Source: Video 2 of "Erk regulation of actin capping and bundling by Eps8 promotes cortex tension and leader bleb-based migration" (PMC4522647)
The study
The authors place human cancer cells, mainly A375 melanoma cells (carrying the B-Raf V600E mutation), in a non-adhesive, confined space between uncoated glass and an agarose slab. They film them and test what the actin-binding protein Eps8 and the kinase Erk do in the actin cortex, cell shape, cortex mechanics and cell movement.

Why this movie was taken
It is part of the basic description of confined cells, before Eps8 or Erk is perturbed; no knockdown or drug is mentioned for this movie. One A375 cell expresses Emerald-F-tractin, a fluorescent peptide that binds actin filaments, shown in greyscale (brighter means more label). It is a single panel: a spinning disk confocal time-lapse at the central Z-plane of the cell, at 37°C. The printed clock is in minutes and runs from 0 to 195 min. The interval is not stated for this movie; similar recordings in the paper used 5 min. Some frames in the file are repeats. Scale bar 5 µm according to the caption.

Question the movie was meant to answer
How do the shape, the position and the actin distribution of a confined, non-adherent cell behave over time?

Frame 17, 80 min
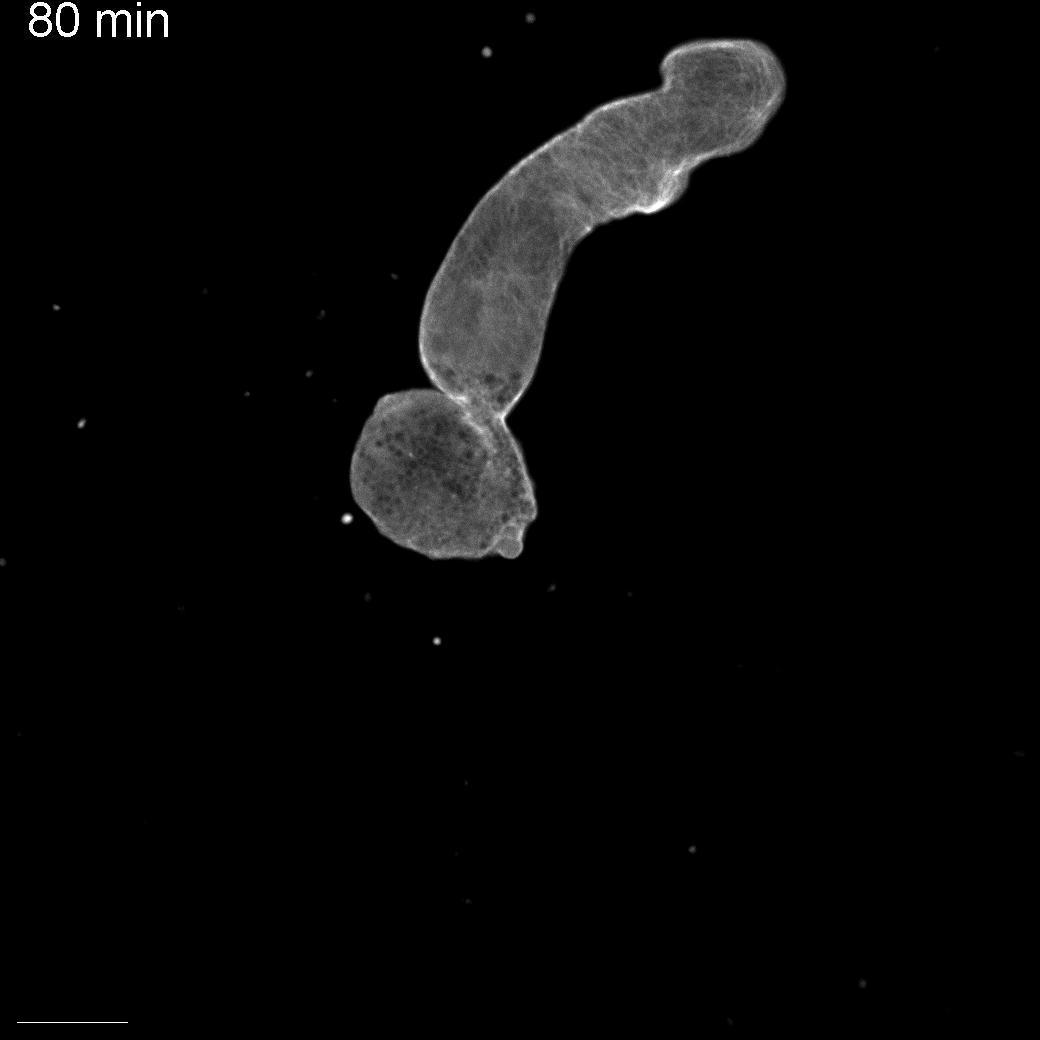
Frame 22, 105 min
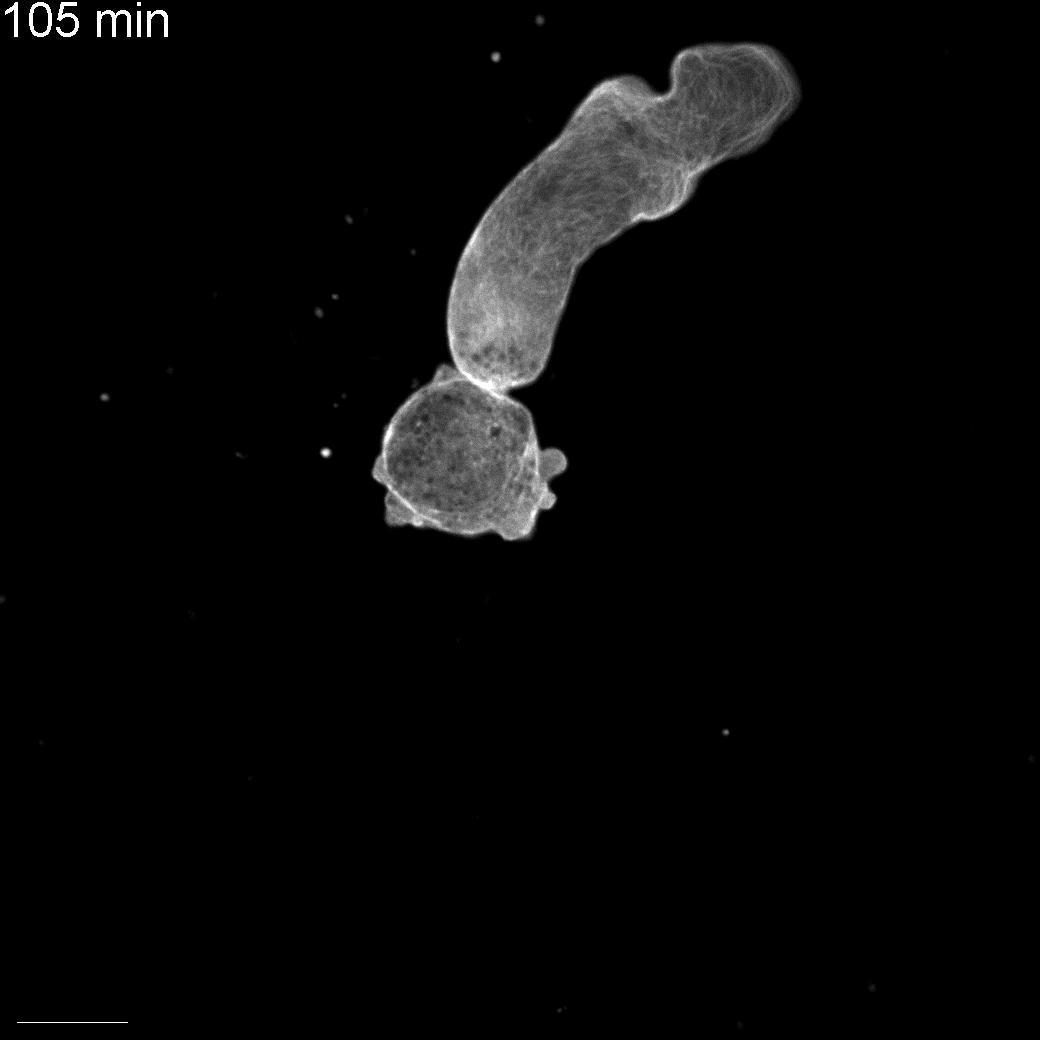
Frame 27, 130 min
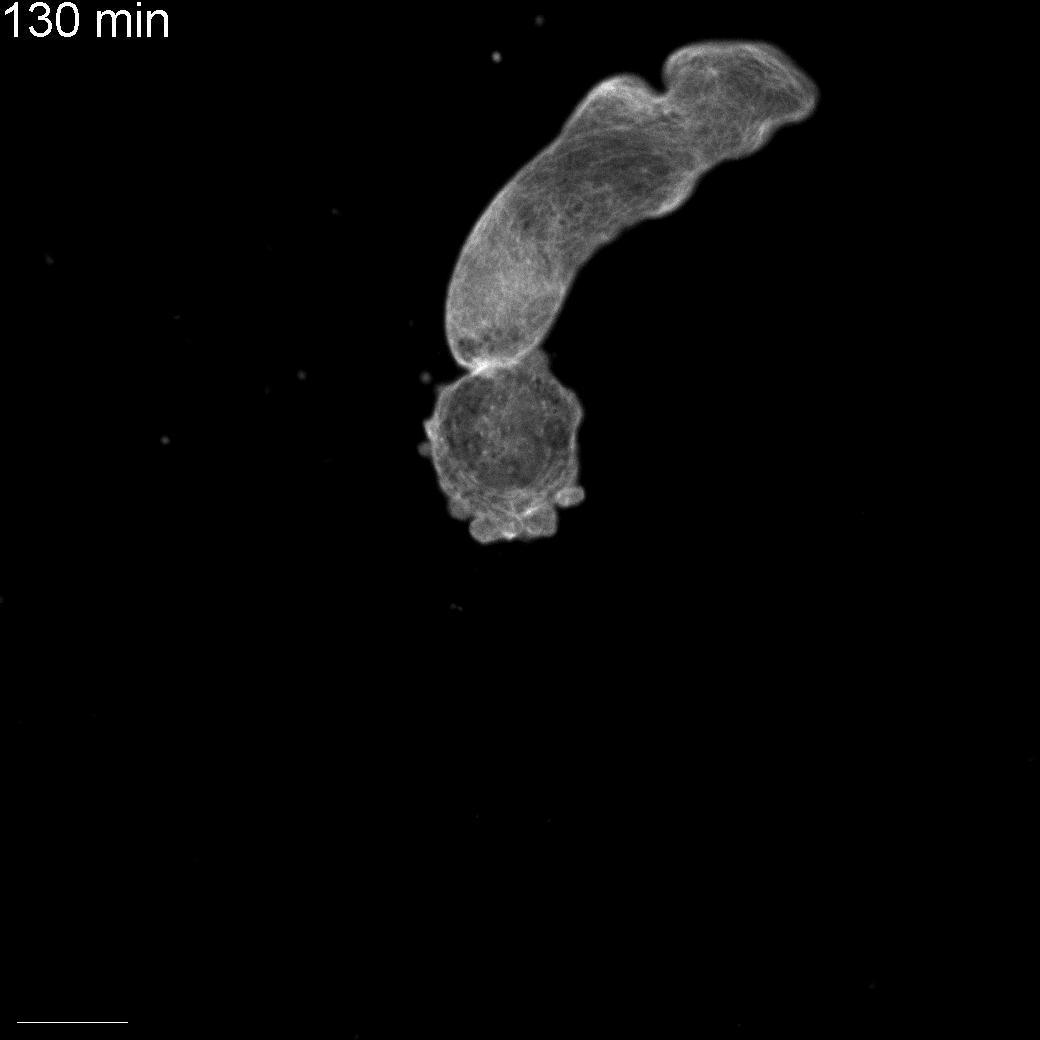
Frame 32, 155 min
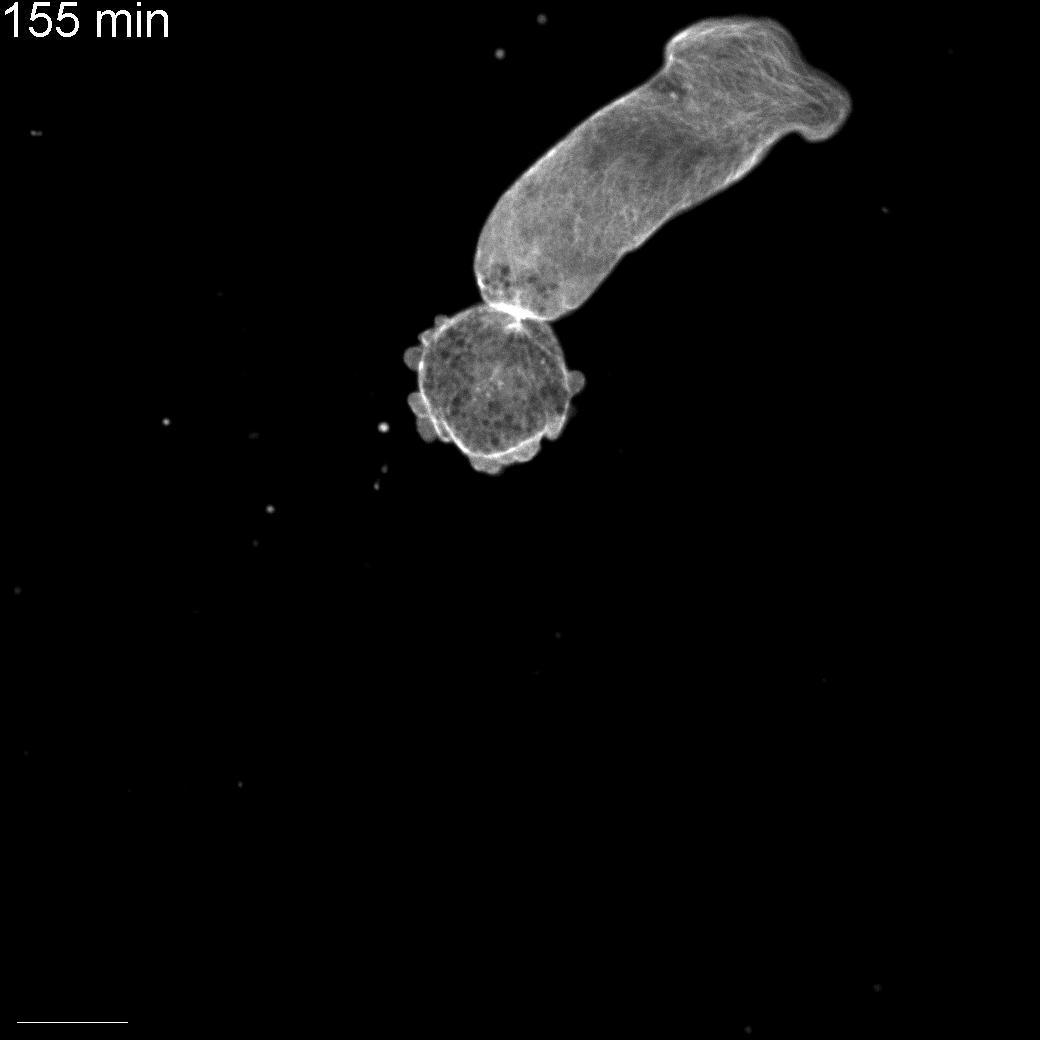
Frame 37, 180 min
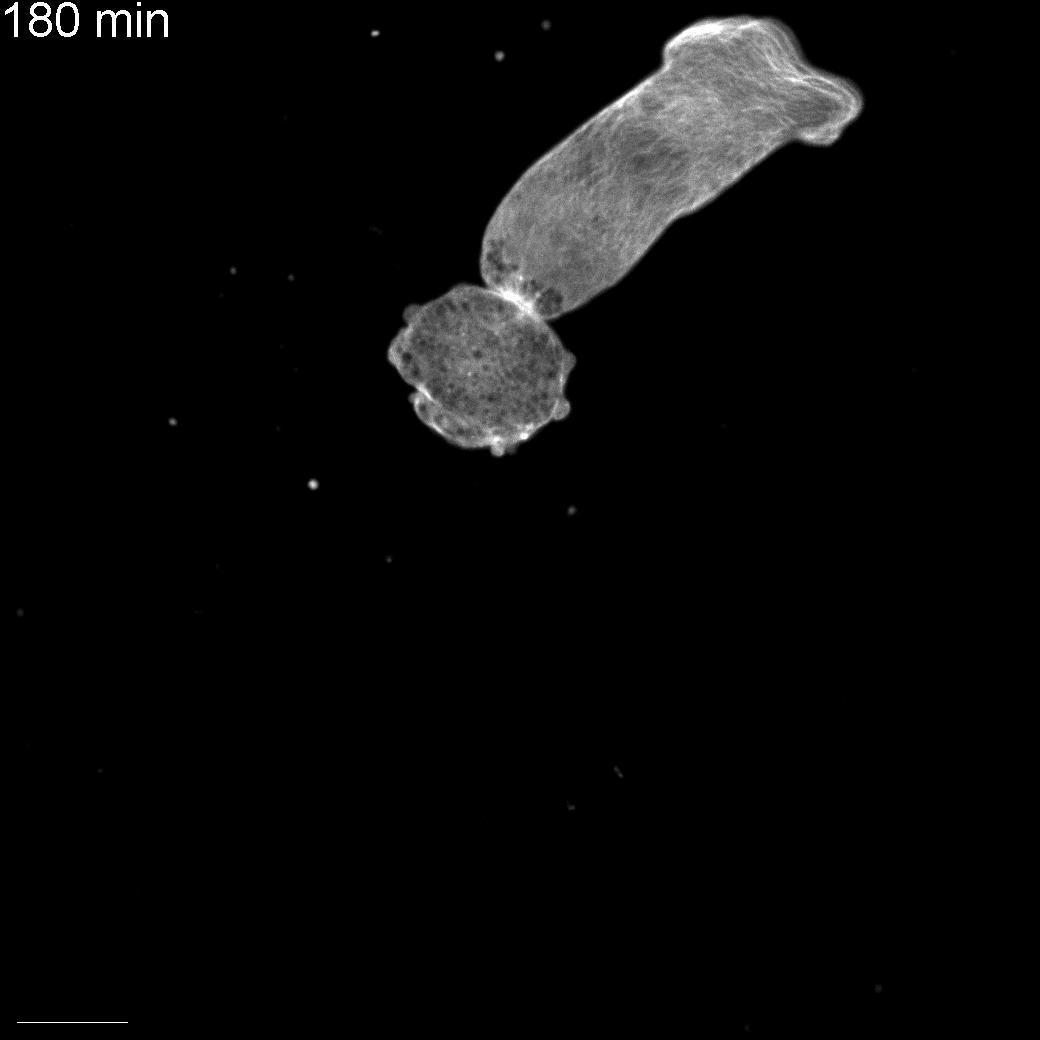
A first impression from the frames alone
Closure of the F-tractin knot coincides with the end of axis switching and with fixed compartment sizes. Shown: the cell moves its contents between lobes until the neck is open and stretched at 85 min. By 90 min the neck is a dense F-tractin knot, and from then to 185 min front and rear areas stay nearly constant with no new axis. Inference: the knot may be a contractile valve that blocks pressure-driven return of cytosol, so polarity would be locked by plumbing rather than by a maintained tip-to-rear signal. The alternative is that both compartments have simply reached equal pressure, with the knot a by-product.

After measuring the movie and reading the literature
Cell lobe sizes survive reopening of the neck
In one squeezed melanoma cell, the two lobes had reached their lasting sizes ten minutes before the dense actin knot seen at 90 min, and they kept those sizes when the neck briefly reopened, so the film does not show that the knot holds them.

First, what could not be tested: no knot ablation, no dye or volume measure, no myosin or nuclear label, and one cell at 5-min intervals. Cause is therefore open.

A confined melanoma cell moves most of its cytoplasm into one large lobe, leaving a small rear lobe joined by a thin neck. The first reader saw a dense actin knot in the neck at 90 min, thought it coincided with the end of axis switching and with fixed lobe sizes, and proposed a valve that locks polarity.

The knot and the stability are real. Neck intensity rises from 1.14 to 2.02 times the cell between 85 and 90 min, and front and rear areas vary by only 2.5% and 3.3% over the next 20 frames.

The stated coincidence fails. The last axis switch is at 65-70 min, and sizes settle between 75 and 80 min. But one result went against my own first reading: a dimmer actin focus is already in the neck at 80 min (2.03 times its surroundings, against 2.22 at 90). So the knot at 90 min is the second focus, and a valve formed by 80 min is not excluded. At 85 min that focus opened (1.28), with a neck about 2 um wide, and front area changed by 0.55%. That is one opening of one, in one frame: evidence against the knot holding the sizes, not proof.

Before the sizes settled, a smooth dark body, probably the nucleus, straddled the new neck at 75 min and lay in the front by 80. Automatic detection agreed only in part. A similar split with a wide neck had reversed, so a narrow neck may matter even if the knot does not.

Other movies point both ways. In Video 9 no net exchange of protein is detected across a neck over nine seconds, which fits the paper's barrier. In Video 5 the front gained 14% in area through a narrow neck in 50 min, and an earlier narrow neck reopened; that cell carries an Eps8 mutant and no actin label.

The source paper already shows neck actin, neck myosin and a diffusion barrier. Later papers link neck actin turnover to retraction (PMC8253594) and stability to EGFR-PI3K (PMC13364714). This cell is atypical: its front is over twice its rear, while the paper's leader blebs are usually 10-20% of the cell body and generally exclude the nucleus.

My reading: the knot is more likely a consequence of an established neck than its lock. Seen in one cell; mechanism untested.

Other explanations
(1) CONTRACTILE VALVE LOCKS POLARITY (about 20%). For: the focus at 80 min coincides with the settling of sizes; a similar split with a wide neck at 55-60 min (63,090/19,355; 57,756/22,117 px; neck 162-174 px) reversed, whereas the narrow-neck state did not; in Video 9 the bleb/body ratio shows no trend (6.3-6.8 from 1.1 to 7.7 s, 5.6 at 8.6, 6.5 at 9.5) and both sides decay alike (tau 8.2 and 8.6 s), so no net exchange is detected over 9 s, with bleaching likely dominant and colour inversion only approximate. Against: 1 of 1 opening drained nothing; in Video 5 (1 cell) the front grew 47,584 to 54,359 px and the rest fell 48,076 to 41,603 in 545-595 min at near-constant total, with a 27-55 px neck, so a narrow neck can pass bulk area; that cell lacks an actin label, so a dense knot there is unknown.
(2) EQUAL PRESSURE, KNOT A BY-PRODUCT (about 25%). For: sizes held with the neck open; small blebs continue on the rear. Against: pressure is not measured here; the reversal at 60-75 min needs another cause. It overlaps with the best explanation.
(3) MAINTAINED SIGNAL (not given its own share; overlaps with both). For: the leader bleb in Video 6 is gone between 8 and 12 min, after U0126 appears; PMC13364714 reports EGFR-PI3K maintenance. Neck segmentation in Video 6 failed, so no drainage rate is claimed.
(4) ARTEFACT (about 5%): saturation, focus and overlapping lobes affect knot brightness and could hide a residual strand at 85 min; they do not explain the areas.

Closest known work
NEAREST: PMC4522647 (opened, source). Same: contractile actin/myosin neck and diffusion barrier. Left as new: in 1 cell, lobe sizes settle at 75-80 min and survive one neck opening, with apparent nuclear transfer to the front. 
PMC8253594 (opened, passages): ADF/cofilin depletion gives elongated necks in about 30% of cells, and about 60% of those cells show blebs that never retract. Same: neck actin state and failed retraction; differs: knockdown, no timing or volume. 
PMC13364714 (opened, passages): persistent leader blebs maintained by EGFR-PI3K and CD44; a signalling account. 
PMC4328143 (opened, one passage): stable-bleb cells with a belt-like cortical constriction; zebrafish, no knot timing. 
PMC8684732: not in the open collection, unread. Work on nuclear stiffness in leader-bleb migration is recalled only; searches 29 and 35 did not find it.

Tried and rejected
My first statement that sizes froze before the knot was narrowed: a check shows a focus at 80 min, dimmer than at 90. Watershed often missed the narrowest neck; a shortest-chord cut replaced it, but the chord picks the wrong place at frames 8 and 16, so frame 16 uses the watershed cut. Nucleus detection: first method failed, second partial. Video 6 neck segmentation failed. First Video 9 colour inversion replaced by a path-based one, similar tau. Knot brightness or neck width against area change: none found, low power.

